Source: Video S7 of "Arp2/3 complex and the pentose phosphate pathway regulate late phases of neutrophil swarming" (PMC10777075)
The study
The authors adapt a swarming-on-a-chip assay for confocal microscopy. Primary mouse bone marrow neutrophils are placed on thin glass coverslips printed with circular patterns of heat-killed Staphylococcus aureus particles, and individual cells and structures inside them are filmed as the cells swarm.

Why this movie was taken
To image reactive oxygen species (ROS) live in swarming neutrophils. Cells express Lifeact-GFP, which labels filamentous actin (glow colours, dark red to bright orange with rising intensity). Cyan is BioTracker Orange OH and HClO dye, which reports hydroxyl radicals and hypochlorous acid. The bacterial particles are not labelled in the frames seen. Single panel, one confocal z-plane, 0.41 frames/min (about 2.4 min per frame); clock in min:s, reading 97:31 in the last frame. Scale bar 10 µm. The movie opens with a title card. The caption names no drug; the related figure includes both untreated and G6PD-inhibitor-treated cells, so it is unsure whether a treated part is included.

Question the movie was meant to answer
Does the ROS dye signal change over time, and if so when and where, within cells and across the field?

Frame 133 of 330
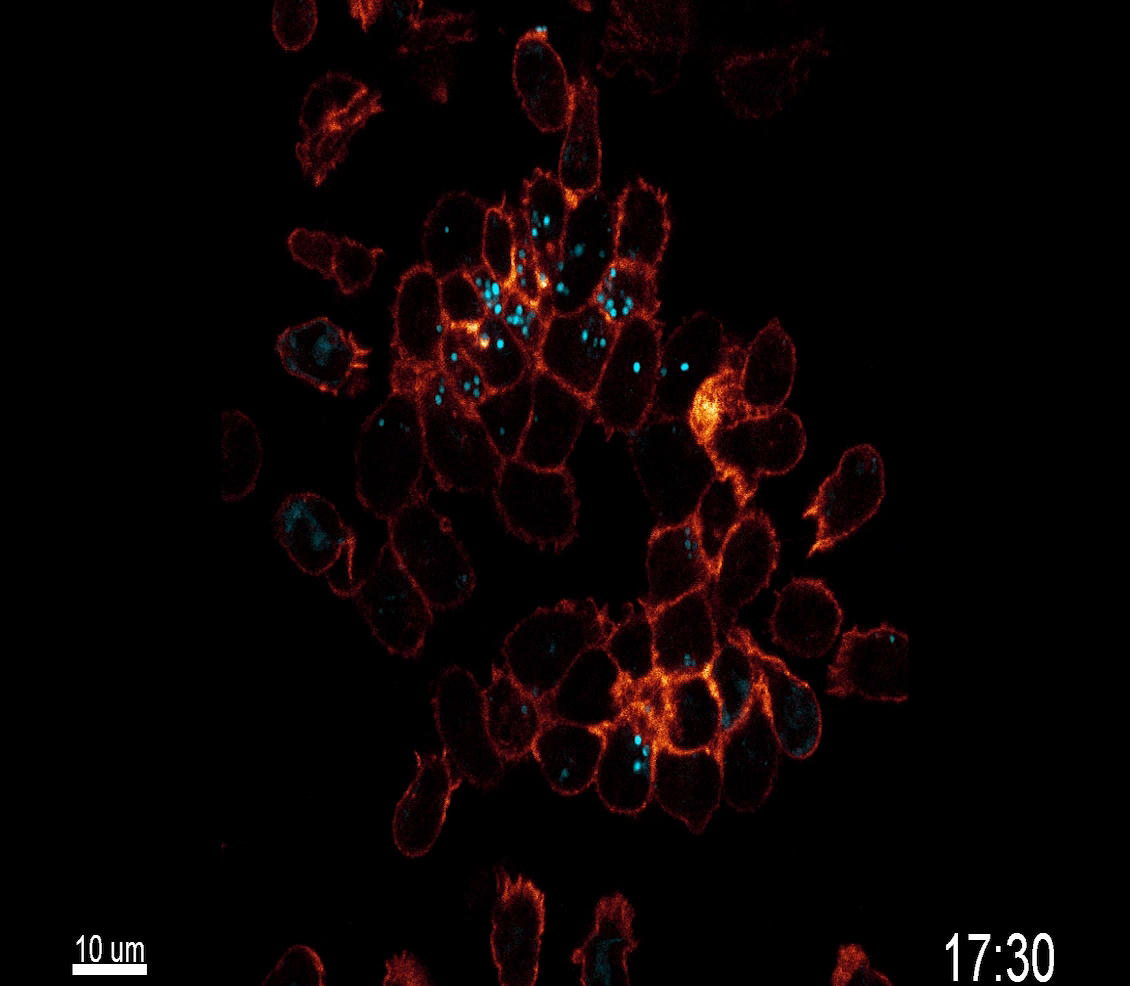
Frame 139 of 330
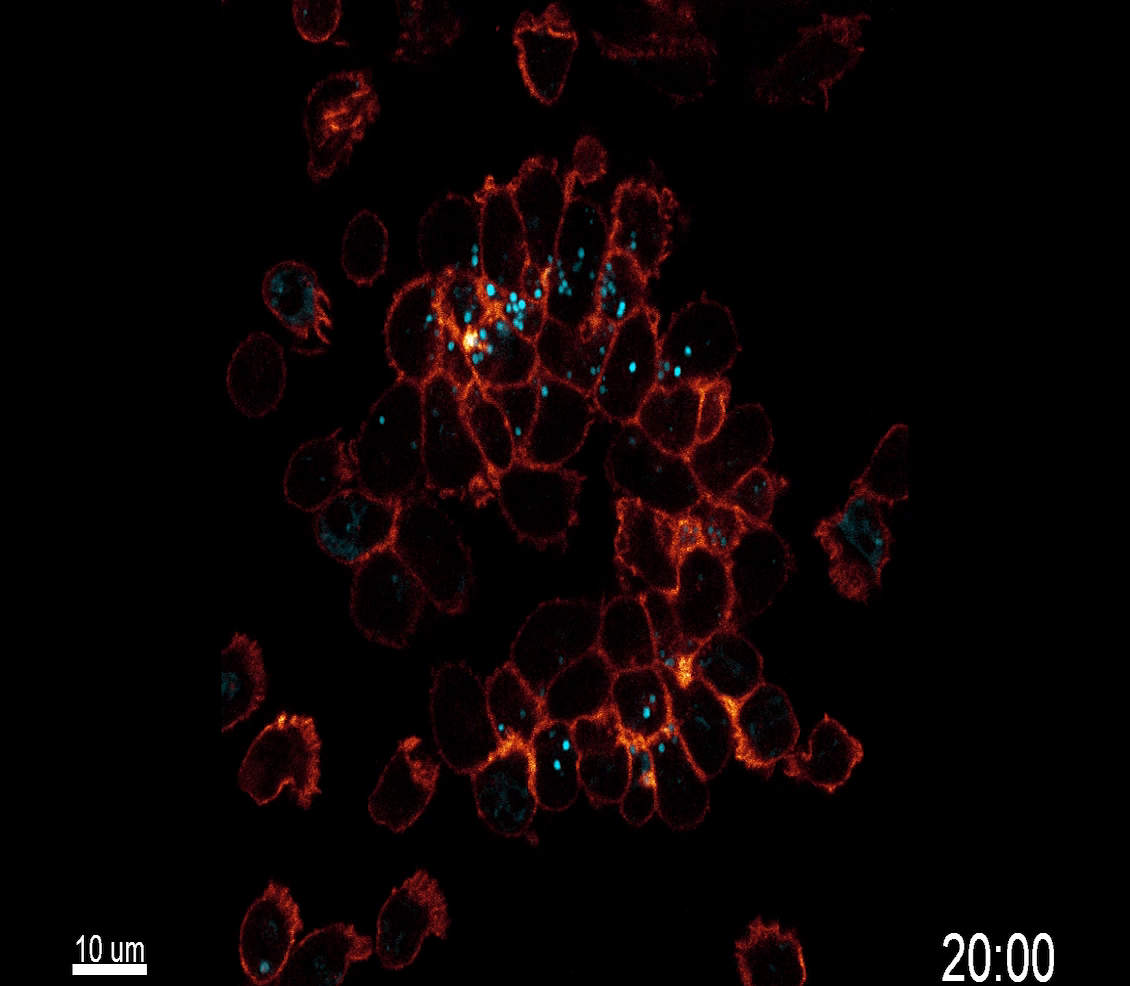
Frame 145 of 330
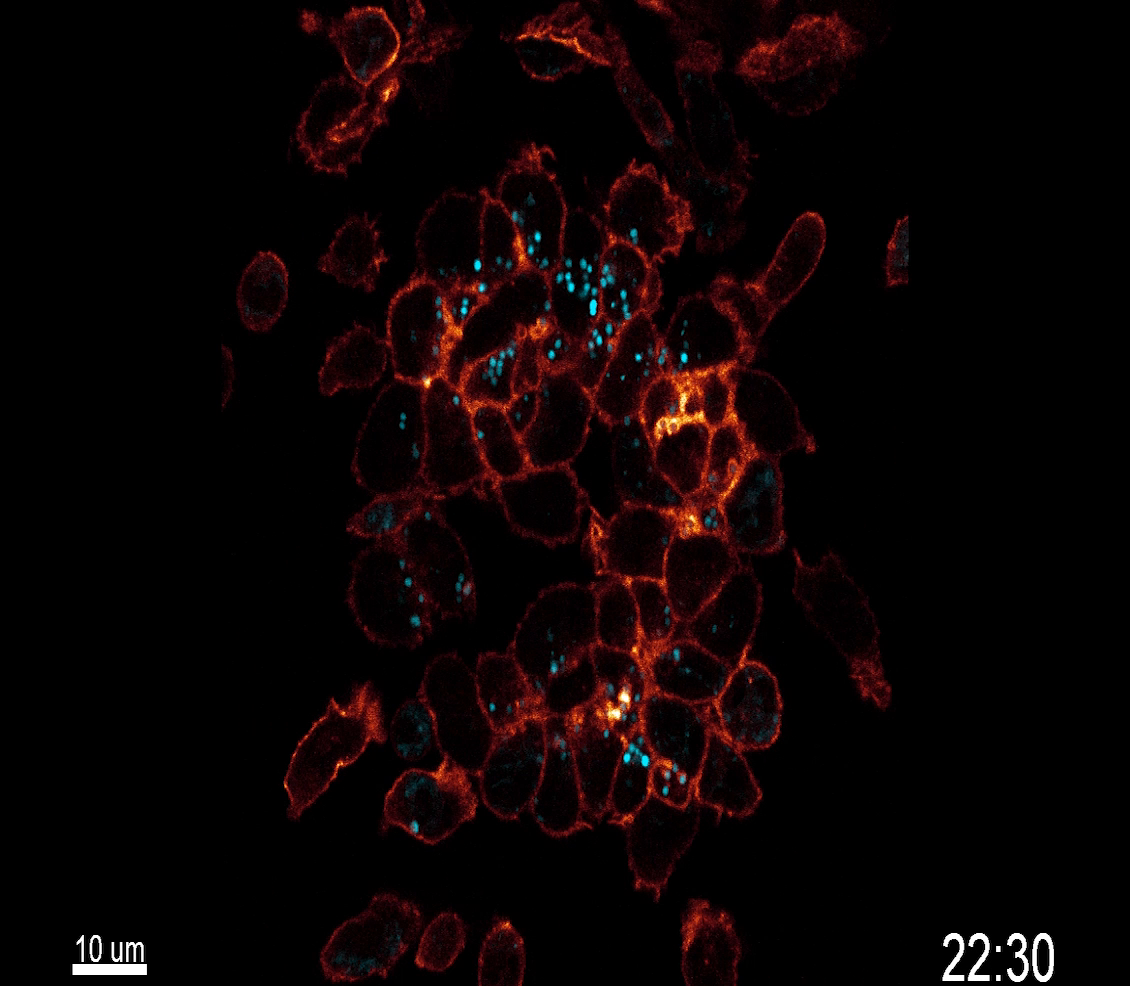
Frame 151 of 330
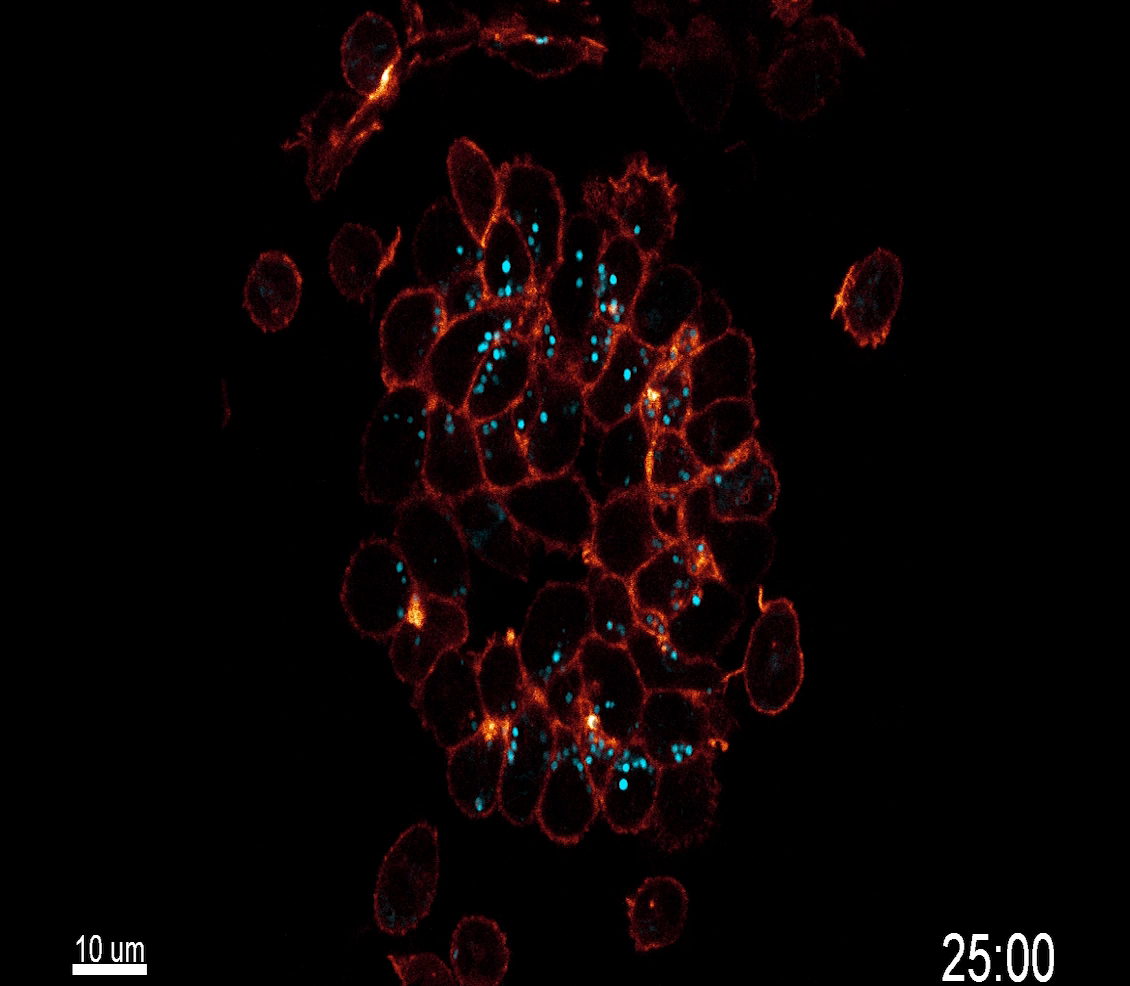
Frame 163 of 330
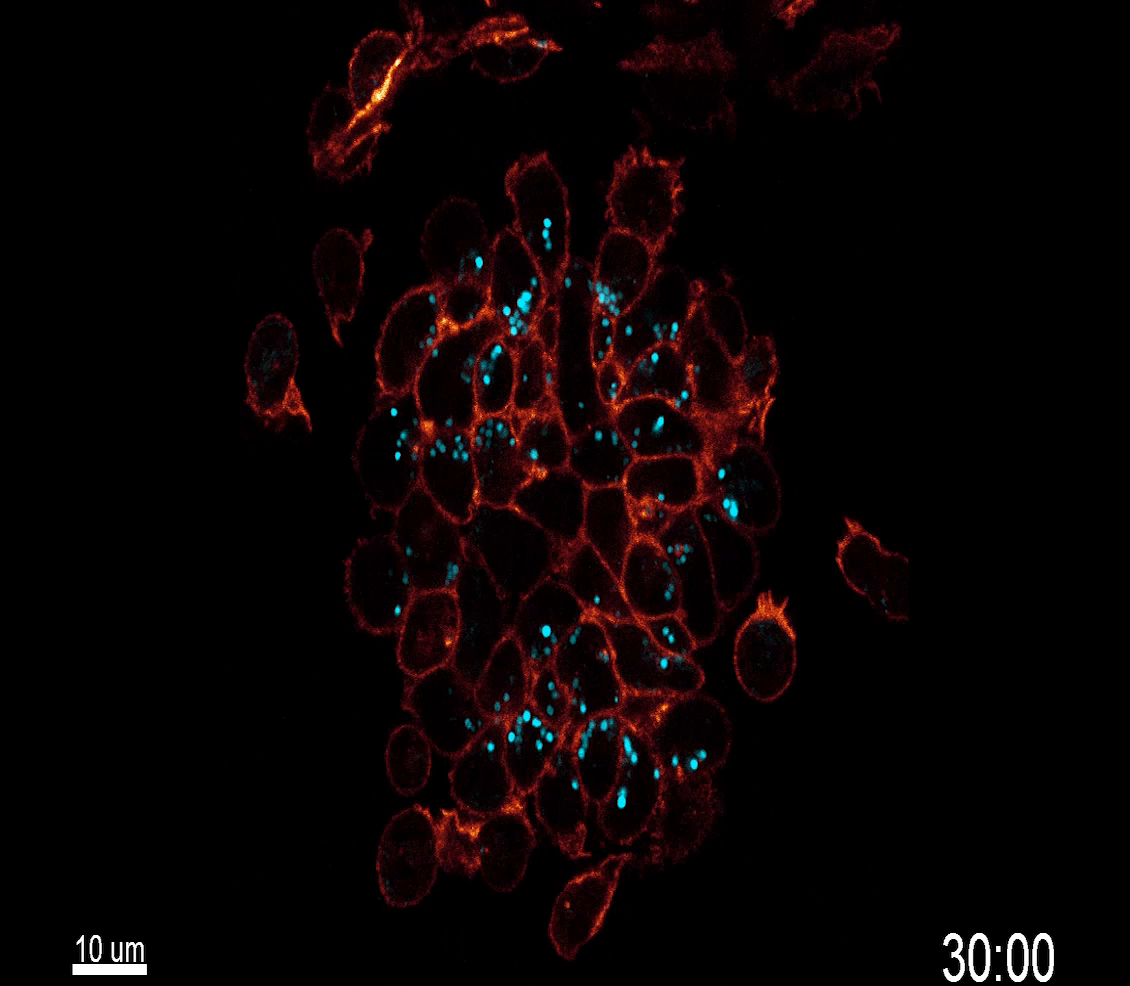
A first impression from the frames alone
Local actin loops precede oxidant spots by one or two sampling intervals. Seen: at 22:30 a dense, scalloped actin band between bridge neighbours holds almost no ROS dye. By 25:00 the band has gone and a cell at about the same place carries several mostly dim spots. Similar sequences recur on the flanks and in the lower cluster. Established: NADPH oxidase assembles on phagosomes around or after closure. Inference: the 2.5-5 min lag reads out cup closure to detectable OH/HClO in a crowd. Cells shift between frames, particles are unlabelled, and some actin foci leave no spots, so the link is local and statistical rather than proven in one cell.

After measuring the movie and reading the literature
Actin flares do not reliably precede oxidant spots
In one growing swarm of mouse neutrophils, a striking spot where an actin band gave way to oxidant-filled spots within 2.5 to 5 minutes is real, but only 29 of 65 actin flares gained more oxidant signal than matched places 5 minutes later, so the flares and spots share the same area without a dependable lag.

The test that would settle this, following one labelled particle from actin cup to oxidant in volumes, cannot be run here: particles are unlabelled, and there is one plane every 2.5 min. The test that can be run, whether dye gain after actin foci beats matched places, went against the claim by count.

The named case is real. At 22:30 a bright actin band sits between cells at the bridge with almost no dye; at 25:00 it has shrunk to a residue and five spots are present, and at 27:30 seven brighter ones. The lower right flank behaves alike. The lower cluster shows both together and the left flank shows dim spots first, so two of four inspected sites follow the proposed order. The strongest focus in the movie gained no spots.

Across 65 early foci, mean dye gain over 5 min was 2.61 against 1.08 at on-pattern sites (p=0.008), but only 29 of 65 exceeded their own control mean and the median excess was negative. Matching also for distance to the swarm edge and previous dye left 2.67 against 2.03 (p=0.10, 28 of 64). Whole-time-point resampling had already included zero. At the 31 strongest foci, spots increased at 15 in the 5 min after and at 18 in the 5 min before. Around 81 newly appearing spots, actin was raised before, during and after, and highest at or just after appearance. Late foci showed nothing general: 62 of 138 above control. In favour of a lag, the early actin-dye correlation leans forward in time, and weak lags could be missed.

The best reading is shared location and period. Cells engaging the particle pattern during growth carry both actin foci and new oxidant spots; 31 of 31 strongest early foci lie on the pattern, placed by eye from Figure 7A, which shows this swarm. Whether the foci are cups and the spots phagosomes is untested here. A true sequence blurred by slow sampling remains possible, as do spots moving into the plane, since the paper finds cups at the bottom and oxidant above.

The order itself is in the source paper: Figure S4 follows one cell from cup-like actin at 04:40 to ROS at 09:20. Other work shows bacterial oxidation within seconds of phagocytosis and NOX2 gain from one minute after closure, so a lag of minutes cannot be read as cup-to-oxidant time. What is left is a vivid example, from one swarm, of an order already in print, and a population check that does not establish it.

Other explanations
1. True cup-to-oxidant sequence, 2.5 to 5 min, blurred by sampling and cell movement (about 25%).
For: 2 of 4 inspected sites; on-pattern mean gain 2.61 vs 1.08; Figure S4 shows the order in one tracked cell; new spots start dim and brighten.
Against: 29 of 65 foci above control, median excess -0.46; before/after spot counts; strongest focus without spots; cups lie at the bottom plane and oxidant mostly above it.

2. Older spots or other cells moving into the plane (about 10%).
For: bridge cells rearrange; the paper puts ROS above the particles.
Against: dim-then-bright spots; whole-swarm drift at most about 7 px per step from 22:30. Not excluded without z.

3. Display artefact, bright actin masking dye (about 5%).
For: 2.5 um disc altered both before and after foci.
Against: dim spots are visible among bright actin.

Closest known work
Nearest: PMC10777075 (source; passages, figures, supplement opened): same cells and dye; the order is shown in one cell. Left as new here: only a population check, which does not establish the lag.
PMC5839695 (passages opened): E. coli oxidised within seconds of phagocytosis by neutrophil-like cells; same order, far shorter, different probe, no crowd.
PMC7751761 (passages opened): phagosomal NOX2 rises from 1 min after closure, still rising at 20 min; enzyme, not oxidant.
PMC11997354 (passages opened): F-actin disassembly promotes ROS in mouse neutrophils; no swarm.
PMC7744523 (passages opened): in macrophage-like HL60 cells actin leaves the phagosome just after internalisation, and this is needed for lysosome fusion; no oxidant measured.

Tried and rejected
My first reading, a statistical lag carried by phagocytosis, rested on mean gains; per-focus counts, added matching and before/after spot counts did not hold it up. Repeated frames: one frame kept per time point. Drift: small from 22:30. 2.5 um disc: masked by actin. Correlation with dye change: no clear lag. Loss of coupling after 35 min: dropped as a claim, since the early coupling is itself not established. Sensitivity: a gain of twice control imposed on the 4 um disc gave p 0.02-0.09, so weaker lags could be missed. A check gave no output and was redone as a check.

